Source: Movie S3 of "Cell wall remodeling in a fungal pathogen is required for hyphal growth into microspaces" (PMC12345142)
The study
The authors place microconidia (asexual spores) of Fusarium oxysporum in a PDMS microfluidic device and film the hyphae that grow from them at very narrow channels. They compare the wild type with isogenic gene deletion mutants, including mutants in three conserved MAPK pathways.

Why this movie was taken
It shows the hog1Δ mutant (printed as "hog1D"), which lacks Hog1, the MAPK that mediates responses to high osmolarity. No fluorescent marker is described for this movie; the image is greyscale transmitted light. Three parallel channel units are stacked in one view, each with a wider space on the left that tapers to a narrow channel (about 1 µm wide by design, measured at 1.4 ± 0.2 µm) and a wider space on the right. Microconidia are trapped in front of the channels, on the left. Wild-type hyphae average 4.3 µm wide. The medium is potato dextrose broth, at 25°C. One frame every 20 min; the clock (h:min) runs from 00:00 to 12:40. Scale bar 20 µm.

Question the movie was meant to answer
How do hyphae lacking Hog1 grow and look when they meet a channel much narrower than themselves?

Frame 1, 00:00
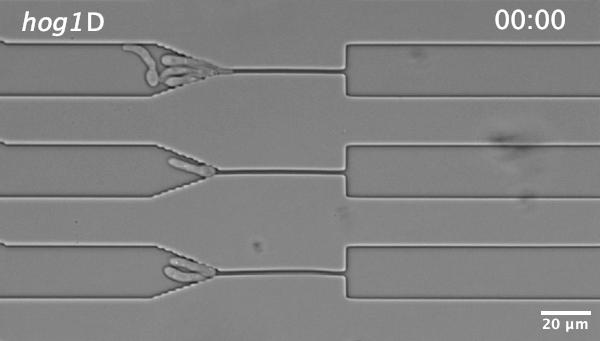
Microconidia of *F. oxysporum* are asexual spores that take up water and nutrients, then break symmetry and send out germ tubes. A germ tube becomes a hypha, which extends only at its tip. In filamentous fungi generally, microtubules and actin deliver vesicles of membrane and wall-building enzymes there, often through a Spitzenkörper, while turgor stretches the soft new wall and the older wall behind stiffens.

To enter these channels, a hypha of wild-type width (4.3 µm) would have to build a tip about three times thinner while keeping its polarity and balancing turgor against wall yielding. Fungi lacking Hog1 typically adjust poorly to high osmolarity, because this MAPK promotes the accumulation of solutes such as glycerol. The mutant therefore tests whether that pathway is also needed under confinement, in ordinary broth without added osmotic stress.

At this point the cells are at or just past germination. A cluster fills the upper taper, one cell lies in the middle taper and two in the lower. Several are elongated, up to about 20 µm, and the bent cell in the upper unit has a rounded end and a narrower extension, probably a germ tube. One cell of the upper cluster has already entered its channel: the first 6–7 µm past the mouth are pale, probably hypha, and the rest is dark medium. The middle and lower channels and the spaces beyond are still empty, although cells abut both mouths.

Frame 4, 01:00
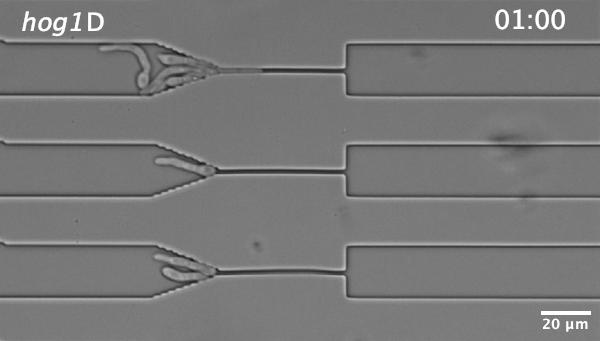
The *hog1*Δ mutant builds and maintains a tip thin enough for the channel. In the upper unit the hypha advances steadily, about 4 µm every 20 min, until it reaches roughly 18 µm past the mouth. The channel turns from dark to paler grey behind the tip, probably because cytoplasm and wall replace medium and bend light less against the PDMS. Hog1 is therefore not strictly needed for early polarized extension under confinement, nor probably for entry, which preceded the film.

Other cells extend away from the constriction. The bent cell's germ tube gains about 10 µm along the wall, and single cells in the middle and lower tapers lengthen backwards by about 5 µm. Their channels show no hypha. These cells probably have a polarity site at the free end. A neighbour in the upper cluster also extends backwards, and the bent cell's rounded end shifts about 4 µm, probably pushed by that growth.

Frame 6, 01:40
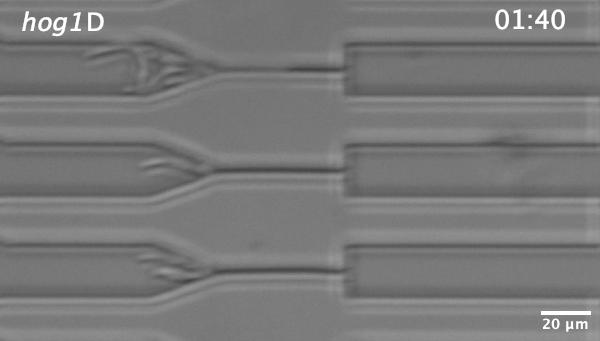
The hypha inside the upper channel keeps its polarity without Hog1 and begins to quicken. Its tip gains about 5 and then 5–6 µm in successive 20 min intervals, up from about 4 in the first hour, and lies roughly 29 µm past the mouth, just over halfway through. A tip that speeds up as its narrow tube lengthens argues against confinement steadily exhausting turgor or starving the tip of vesicles over this distance. A thin tube also needs less new wall and membrane per micrometre, which may partly offset the squeeze.

This tip is faster than the unconfined ones: the bent cell's germ tube and the single cells in the middle and lower tapers each extend backwards only about 5–6 µm over the whole 40 min. These cells are probably still young germ tubes with a modest vesicle supply, so the comparison is not a clean test of confinement. Neither of their channels shows a convincing hypha. The focus has shifted, so the cells' thinner, fainter look is not shrinkage or lysis.

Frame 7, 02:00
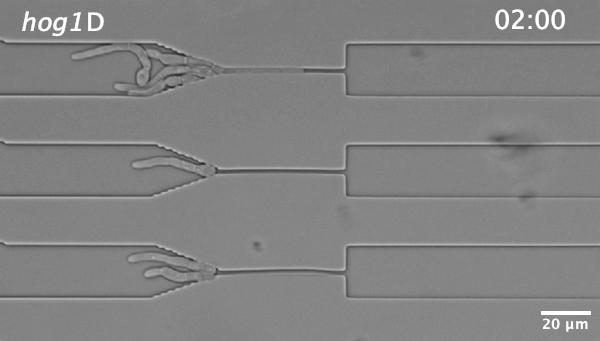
The *hog1*Δ hypha in the upper channel still extends at its tip without any sign of tiring. The boundary between paler, hypha-filled channel and dark, medium-filled channel moves on by about 6 µm, to roughly 35 µm past the mouth, leaving about 17 µm to the exit. Between two sharply focused views an hour apart the tip has averaged 5–6 µm per 20 min, against about 4 before, so its speed-up is real and no effect of focus. Vesicle delivery and turgor probably still meet the demands of the thin tip, even as the supply route through the narrow tube lengthens.

Now back in focus, the cells behind the channels look intact and smooth, about 3–4 µm wide, with no swelling or bursting that would suggest poor turgor control. Their free ends extend backwards by roughly 3–5 µm. In the middle and lower units the opposite ends abut the mouths, yet both channels remain empty. Since the upper hypha can enter, these cells probably lack an active growth site at that end, rather than being unable to squeeze in.

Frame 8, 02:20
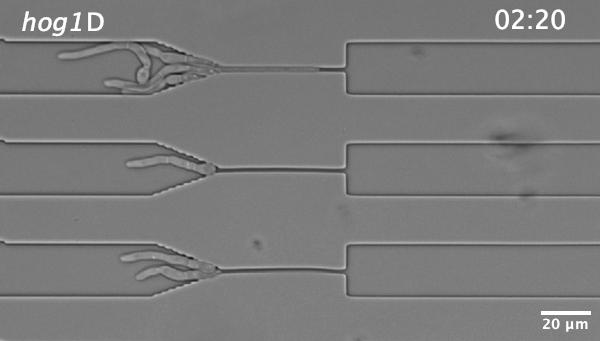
The *hog1*Δ hypha in the upper channel keeps the quicker pace of the last interval. Its tip advances about another 6 µm, to roughly 41 µm past the mouth and 11 µm short of the exit. This strengthens the case that vesicle supply and turgor are not running down as the thin tube lengthens, even without Hog1.

The bent cell's germ tube, growing freely, gains nearly the same, 5–6 µm, while the other free tips extend backwards only about 3–4 µm. Growth rate so far therefore differs from cell to cell more clearly than it falls with confinement, probably reflecting germ tube age and supply.

A fine transverse line now shows more clearly across the middle cell, and the bent germ tube has a similar one where it follows the wall. These are probably septa, dividing the hyphae into compartments behind tips that keep growing, though sharper focus may explain the new clarity. The middle and lower channels remain empty.

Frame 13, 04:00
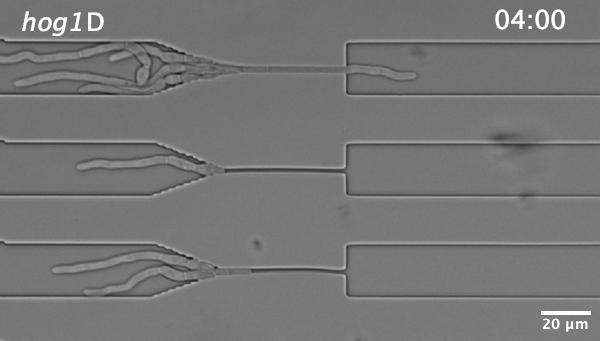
The *hog1*Δ hypha in the upper unit leaves the channel and widens again, so a micron-scale tip can rebuild a broader growth zone without Hog1. It exits by 03:00 without a visible pause, then extends about 28 µm into the open space, gaining 6 and later 9 µm per 20 min. It is just over 3 µm wide there, smooth and unswollen, so turgor and wall yielding probably stay balanced. It already gained about 8 µm per 20 min just before the exit, and an unconfined neighbour accelerates from about 5 to 9, so release brings no obvious burst. At 03:20 a cross-line appears about 20 µm inside the channel, probably a septum laid down in the confined segment. Behind it the channel itself broadens from the mouth inwards, to about 10 µm by 04:00, probably as a second hypha wedges in.

The lower channel gains a hypha too, about 4 µm inside at 02:40 and some 14 µm at 04:00, while the middle cell pushes in only about 3 µm. This supports a late second growth site at the channel end rather than an inability to squeeze. From 03:20 a new tip also emerges by the bent cell, probably a branch, while that cell's germ tube grows out of view.

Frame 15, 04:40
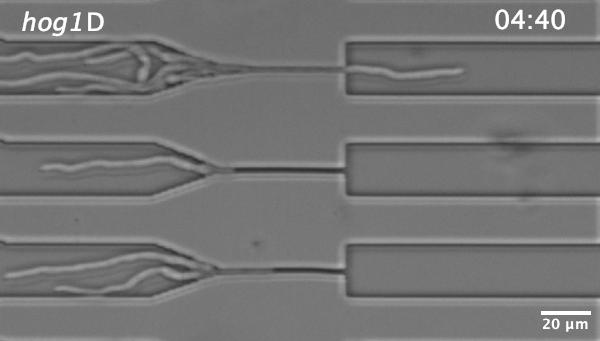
The *hog1*Δ hypha released from the upper channel grows steadily at full width, so it probably still secretes and inflates normally after the squeeze. Its tip gains about 9 µm and then 9–10 µm per 20 min, reaching some 47 µm beyond the exit, unbranched and with only a gentle bend. The free tip of a cell in the lower taper keeps the same pace, so release seems to restore ordinary growth rather than cause a special burst.

The lower channel's hypha speeds up, from about 2–3 to 4–5 µm per 20 min, and now lies about 23 µm inside, matching the upper hypha's rate at the same depth. The middle cell grows at both ends, but unequally: about 14 µm at its free tip and only 4 µm at the channel end over 40 min. Resistance in the channel may slow that end, or its younger growth site may receive fewer vesicles. The thinner outlines come from defocus and are no evidence of shrinkage.

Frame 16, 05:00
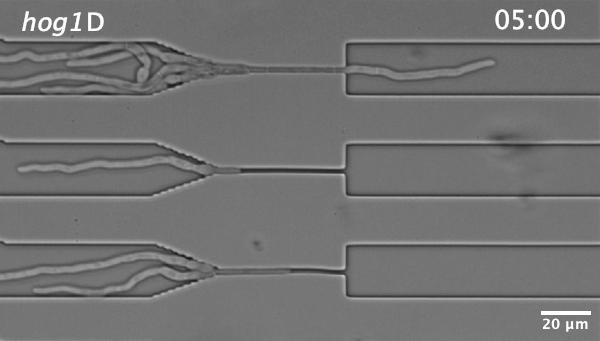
The *hog1*Δ hypha released from the upper channel accelerates. Its tip gains about 13 µm in 20 min and reaches some 60 µm past the exit, still smooth, unbranched and about 3 µm wide, while curving gently toward the side wall. The measurable free tips behind the channels gain only 6–9 µm, so it now outpaces them, which weakens my suggestion that release simply restored ordinary growth. A lasting benefit of release is possible, but this tip probably also draws vesicles from a longer stretch of hypha; that its supply must cross a micron-wide tube evidently does not hold it back. Defocus at 04:40 may exaggerate the jump.

The lower channel's hypha advances another 6–7 µm, to about 29 µm inside, so confinement again causes no slowdown. The middle cell remains unequal, gaining about 9 µm at its free tip but 2–3 µm in the channel. Because the lower hypha sped up after a similarly slow start, a young growth site explains this at least as well as resistance.

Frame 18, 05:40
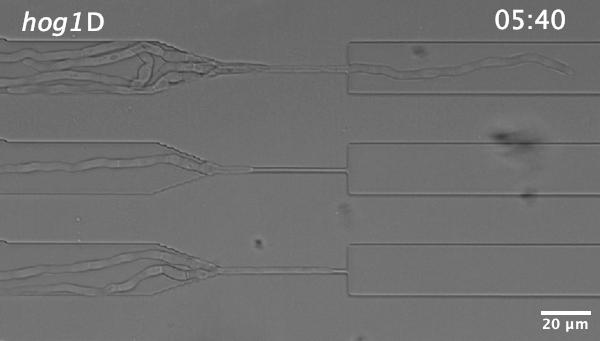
The *hog1*Δ hypha released from the upper channel speeds up further, so its acceleration was not just a focus artefact. Its tip gains about 15 µm in each 20 min, reaching roughly 90 µm past the exit. It bends away from the side wall with no clear contact, so the turn probably reflects a wandering vesicle supply centre rather than a collision.

The lower channel's hypha also quickens, to about 8 µm per 20 min, and nears the exit without visibly emerging. The middle one gains only 2–3 µm per 20 min and remains about 15 µm inside. Such different speeds in similar channels suggest that each growth site's maturity or supply matters more than the squeeze, although local resistance remains possible.

In the upper channel, a broader, dark-edged stretch lengthens from about 13 to 21 µm inside, probably a second hypha wedging in beside the first. Transverse lines keep their positions in hyphae behind the channels, strengthening the earlier reading of septa; tips evidently keep growing ahead of them.

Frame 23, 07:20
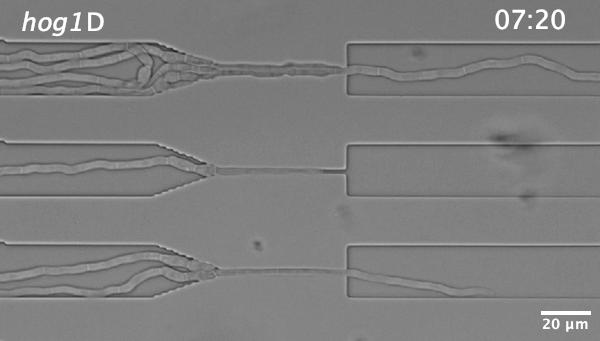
The lower *hog1*Δ hypha repeats the whole sequence: it emerges by 06:00 without a visible pause, regains about 3 µm width and keeps accelerating, from about 8 µm per 20 min inside to 12–15 µm outside. It was already quickening while confined, so maturing tip supply probably contributes alongside release. On nearing the side wall its tip turns to follow it, probably by simple deflection.

The middle hypha triples its pace inside its channel, from about 2–3 to 7–8 µm per 20 min, leaving roughly 10 µm to the exit. Such a speed-up without any change in the squeeze favours a young growth site over persistent resistance as the cause of its slow start.

In the upper channel the broadened stretch reaches the exit, consistent with a second hypha wedging in and stretching the elastic PDMS. A bulge that stays in place from 06:00 means swelling or branching of the first hypha remains possible. Beyond the exit, fine transverse lines suggest that the first hypha has septated normally; its tip has left view.

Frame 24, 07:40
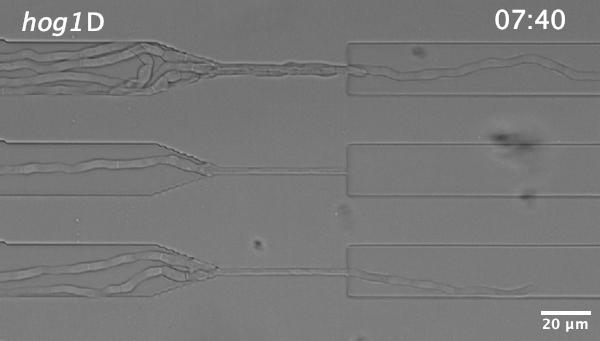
A second *hog1*Δ hypha probably now leaves the upper channel beside the first. A new tapered outline overlaps the older hypha for about 7 µm beyond the exit, and lengthwise lines run through the broadened channel. This favours two hyphae side by side over swelling of the first, although the second could still be its branch. The first hypha keeps its course and shows no collapse, so sharing the stretched channel has not visibly damaged it.

The lower hypha still accelerates after release, gaining about 17 µm to reach some 75 µm past the exit. Its tip now veers slightly off the side wall, so contact guides it only loosely and its growth axis can still wander.

The middle hypha has probably filled its channel, since the dark, medium-filled stretch of about 9 µm is gone, but refocusing blurs that boundary and no tip has emerged. Septa behind the channels stay in place, and the fainter outlines reflect focus.

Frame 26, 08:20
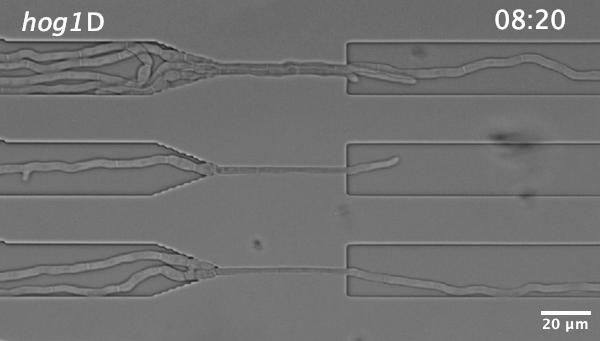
The middle *hog1*Δ hypha now leaves its channel, so hyphae in all three units have passed through without Hog1. It emerges by 08:00 and gains 10–11 µm per 20 min, up from about 7 inside, reaching some 21 µm past the exit at roughly 3 µm wide with a smooth, rounded tip. Its slow start was therefore not a lasting block, and its growth site probably matured while still confined.

In the upper unit the second tip also gains about 10 µm per 20 min, to some 27 µm past the exit, diverging from the first hypha. A third rounded tip appears right at the exit, about 4 µm out; it could be another hypha from the crowded channel or a branch. The lower hypha gains about 18 µm, then leaves view.

Behind the middle channel, a side bump becomes a short branch about 4 µm long, roughly 75 µm from the mouth. This hypha can thus establish a new polarity site while its released tip keeps growing.

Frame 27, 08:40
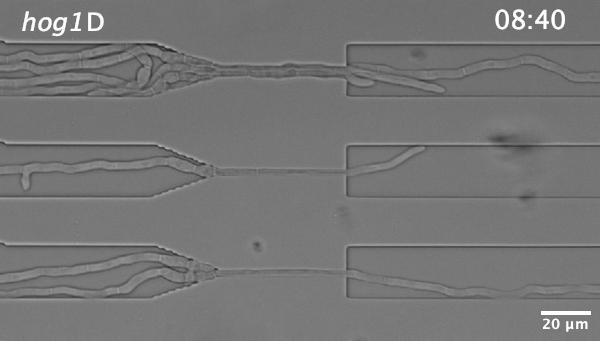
The *hog1*Δ mycelium now feeds several growth sites at once, and the tips released from confinement do not slow. In the upper unit the second tip gains about 12 µm, up from about 10, and lies some 39 µm past the exit. The third gains about 7 µm and is now clearly an active, rounded growth site about 11 µm out, though its origin inside the crowded channel remains hidden.

The middle hypha's tip gains 11–12 µm, bending toward the side wall and just reaching it. The turn starts before contact, so it again probably reflects a drifting growth axis, and its response to the wall is still to come.

Behind that channel, the side branch roughly doubles to 7–8 µm and approaches the parent's width, leaving almost at a right angle. A probable septum lies between it and the channel, so the branch probably draws on its own subapical compartment, which would explain why the released tip does not slow.

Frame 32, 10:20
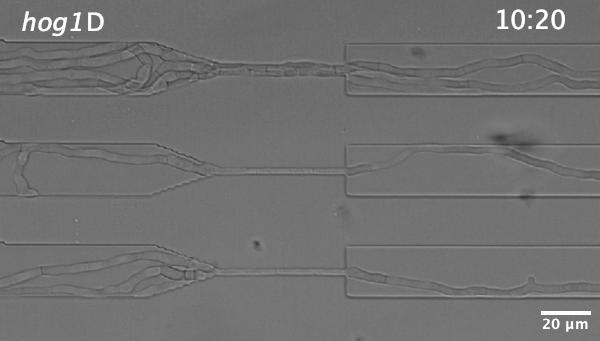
The *hog1*Δ branch behind the middle channel shows that a mutant tip can exert mechanical force. It meets the facing wall by 09:00, then keeps elongating roughly end-on, and the parent shifts about 8 µm until it lies against the opposite wall by 10:00. Turgor probably drives this push, transmitted along a stiff branch. With the parent braced, the branch end broadens, then by 10:20 the branch bends and the tip turns along the wall. Growth continues without visible bursting, so polarity apparently redirects under load.

The released middle tip, meeting its wall at a shallow angle, follows it, then veers off and accelerates to about 19 µm per 20 min before leaving view. Contact angle therefore probably decides between pushing and sliding. At 09:40 a second cross-line appears in its confined segment, about 39 µm from the mouth, so the squeezed tube probably goes on septating behind a fast tip.

The second upper tip reaches about 15 µm per 20 min and also leaves view. New sites arise on both sides of the lower channel: from 09:00 a tip in the taper grows away from it at 4–5 µm per 20 min, and by 10:20 a side bump, probably a branch, rises about 74 µm past the exit.

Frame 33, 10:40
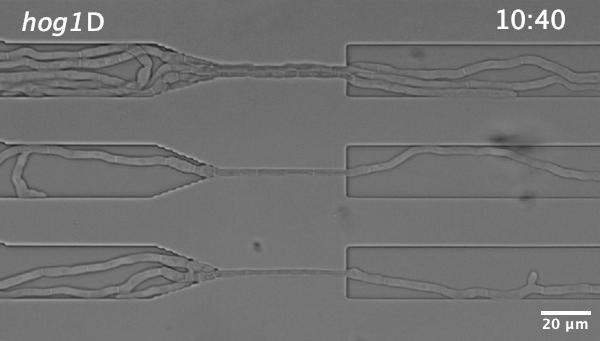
The *hog1*Δ branch behind the middle channel keeps growing after its collision. Its redirected tip gains about 4 µm along the facing wall, toward the channel, and narrows from the broadened heel at the bend. The parent remains braced against the opposite wall and moves little, so growth that had been pushing the hypha sideways now mostly lengthens the tip along a path of lower resistance. This supports reorientation under load, without bursting.

The third upper hypha now shows clearly as a rounded tip about 68 µm past the exit, running along the side wall. Since 08:40 it has averaged about 9–10 µm per 20 min, and about 13 in the last two intervals, so sharing the crowded channel did not prevent sustained extension or acceleration.

The lower side bump lengthens by about 3 µm to 5–6 µm, confirming it as a branch. Two cross-lines hold their places within the middle channel, about 16 and 39 µm from the mouth. They have stayed put through several changes of focus, so they are probably septa, and the thin, confined segment has divided into compartments.

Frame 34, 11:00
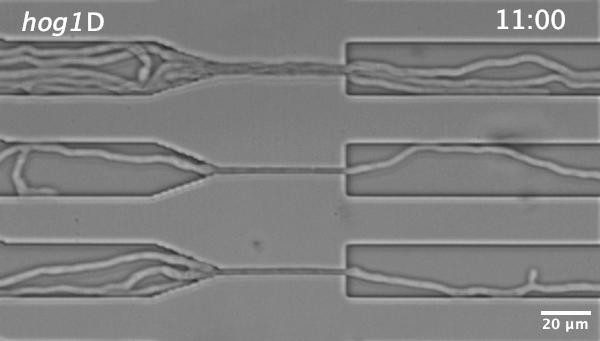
The *hog1*Δ mycelium now divides its growth unevenly among tips. The redirected branch behind the middle channel gains another 4 µm or so along the facing wall toward the channel, the same as in the last interval. Its parent and its heel hold their places, so this tip now extends by sliding along the wall and no longer by shoving the hypha. The collision has therefore left it a working growth site, though a slower one than the free tips, perhaps because it is young or rebuilding its vesicle supply after the turn.

The third upper hypha is the fast one: its tip gains about 13 µm along the side wall, to some 81 µm past the exit, so sliding along a wall is not in itself slow. The lower side branch, by contrast, shows no clear lengthening from its 5–6 µm, so it may have paused while the parent's distant tip takes most of the vesicles; one interval is too short to tell. Defocus accounts for the thinner outlines and missing septa; no hypha visibly collapses or bursts.

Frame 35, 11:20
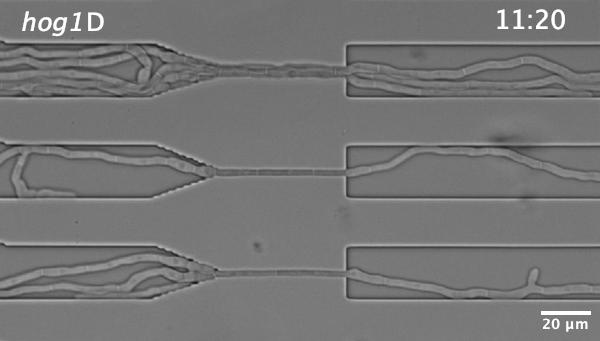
The redirected *hog1*Δ branch behind the middle channel recovers speed after its collision. Its tip gains about 7 µm along the facing wall, up from about 4, while parent and heel stay put. The tip has probably rebuilt its vesicle supply after the turn, as I suggested at 11:00, although defocus then makes the gain approximate. A probable septum lies on the parent about 9 µm from the branch, on the channel side, consistent with the branch feeding from its own compartment.

The third upper hypha still accelerates, gaining about 16 µm along its wall to nearly 100 µm past the exit. In the lower taper, the tip that began growing backwards at 09:00 gains about 11 µm along the wall, beneath the older hypha, so it too has sped up. The side branch beyond the lower channel gains 1 µm at most, which strengthens the case for a pause.

Sharper focus shows cross-lines within all three channels, probably septa, suggesting that confined segments compartmentalize without Hog1; none looks newly formed. All visible hyphae remain smooth and unburst.

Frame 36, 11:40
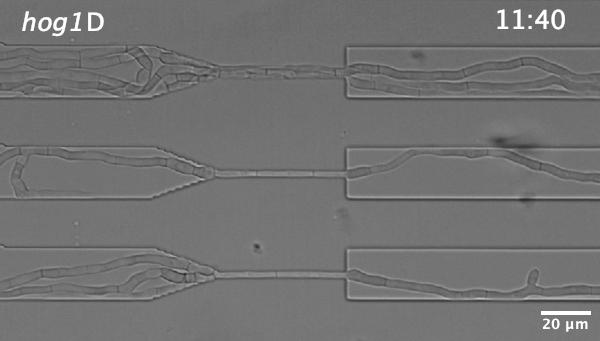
The *hog1*Δ mycelium goes on extending and begins a new branch, while its outlines stay smooth; the reversed contrast reflects focus. The redirected branch behind the middle channel probably keeps its recovered pace: a faint edge along the facing wall lies roughly 7 µm farther toward the channel, although its end is poorly resolved. Beyond that channel, the hypha lying against the wall bulges slightly toward open medium about 50 µm past the exit, faintly at 11:20 and now more clearly, probably a new polarity site.

Cross-walls now show sharply. Septa on the parent flank the branch base, about 11 µm apart, which supports the branch arising from, and probably feeding on, its own short compartment. In filamentous ascomycetes generally, septa keep a pore, so this compartment need not be isolated. The lines inside the middle and lower channels keep their earlier positions, strengthening the reading that confined segments have septated without Hog1.

The side branch beyond the lower channel gains nothing clear, so its pause has lasted about an hour, perhaps because its parent's distant tip dominates. The backward-growing tip in the lower taper cannot be made out here.

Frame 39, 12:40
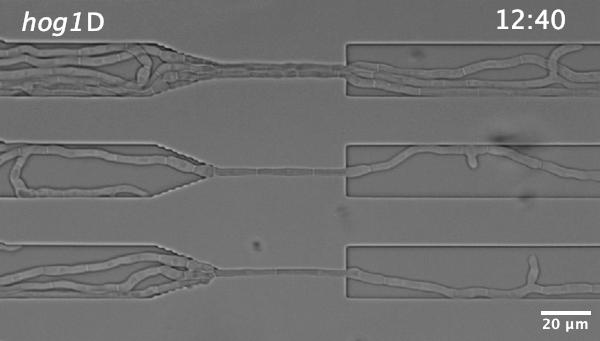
The *hog1*Δ mycelium ends the movie by branching beyond all three channels, so hyphae that have crossed the constriction can still set up new polarity sites. In the upper unit a branch emerges by 12:00 where two hyphae meet, probably from the second hypha, with which its base is continuous. It crosses the first without stopping, reaches the side wall and turns along it at about 7–8 µm per 20 min. Beyond the middle channel, the bump becomes a branch about 6 µm long, pointing into open medium. The lower side branch regains about 4 µm, mostly after 12:00, so its arrest was temporary.

The redirected branch behind the middle channel gains about 8 µm in each of two intervals, then 5, arching off the wall as its tip reaches the taper; it may be buckling against resistance, or simply wandering. In the lower taper the backward-growing tip lies about 80 µm from the mouth by 12:00, and at 12:40 another tip enters from behind. All hyphae remain unburst, so Hog1 appears dispensable for passage here, although this movie holds no wild type for comparing speed.

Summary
*F. oxysporum* hyphae extend at their tips, where delivered vesicles supply membrane and wall and turgor probably stretches the soft new wall. The *hog1*Δ cells did this in channels far narrower than their free hyphae. One upper tip was already 6–7 µm inside at 00:00 and exited by 03:00; the lower hypha was inside by 02:40 and exited by 06:00; the middle one, barely inside at 04:00, exited by 08:00. Each regained just over 3 µm width without visible bursting. Confined tips quickened as they advanced (from about 1–4 to 7–8 µm per 20 min), and released tips reached 15–19 µm, probably as growth sites matured and supply grew. Meanwhile other tips grew backwards, away from the channels. The upper channel broadened from its mouth from about 03:00, reaching the exit by 07:20, and two more tips appeared there by 08:20. Septa subdivided the hyphae, from 03:20 even inside a channel. From 08:20 branches formed behind the middle channel, and from 10:20 beyond the exits; by 12:40 all three units had branches past the constriction.

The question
Hyphae lacking Hog1 enter the narrow channels, stay polarized, extend to the exit, and resume smooth, wider growth. The movie answers this clearly for these three units: 04:00 shows the upper hypha released and the lower one inside, 07:20 the lower one released, and 08:20 the middle one through. Extension inside does not visibly stall, and no tip visibly swells or bursts on exit. Whether Hog1 affects speed or success rate is answered only partly, because few hyphae are seen. In the study's wild-type movie, three hyphae cross channels of the same length at about 2–11 µm per 20 min, which overlaps the mutant, and in earlier work nearly all *F. oxysporum* hyphae passed such channels (PMC8092280). The medium is ordinary broth, so Hog1's role under added osmotic stress is untested. Transmitted light does not show the tip machinery.

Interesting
1. Several hyphae probably share the upper channel, which broadens to several micrometres (03:00 to 07:20, and stays wide). Single hyphae also seem to widen the mouths of the other two channels by about 1 µm, and the wild-type channels widen too. They may wedge the elastic PDMS apart using turgor, so *hog1*Δ could retain substantial force. The broadening is certain; its cause and the hyphal count are less so. Membrane-labelled confocal imaging, with channels of calibrated stiffness, would test this.

2. The branch behind the middle channel pushes its parent across the space, then turns along the wall (09:00–10:40) and recovers speed. Load may reorient the growth site. In *Neurospora*, near-perpendicular collision collapses the Spitzenkörper and yields two daughter tips (PMC6613077), whereas only one tip appears here. The push is fairly certain, the mechanism a guess. Labelled Spitzenkörper or polarity markers, compared with wild type at force-sensing pillars, could show it.

3. Probable septa form inside the confined segments (from 03:20 in the upper, 08:20 in the middle channel), as in the wild-type movie, while growth continues beyond them. Confined compartments may therefore still pass supplies through septal pores, as *Trichoderma* compartments do (PMC12069525), or distal compartments may feed themselves. I am fairly confident of the septa, not of the transport. Calcofluor staining, photoactivated cytoplasmic GFP and laser severing of the confined segment would distinguish these.

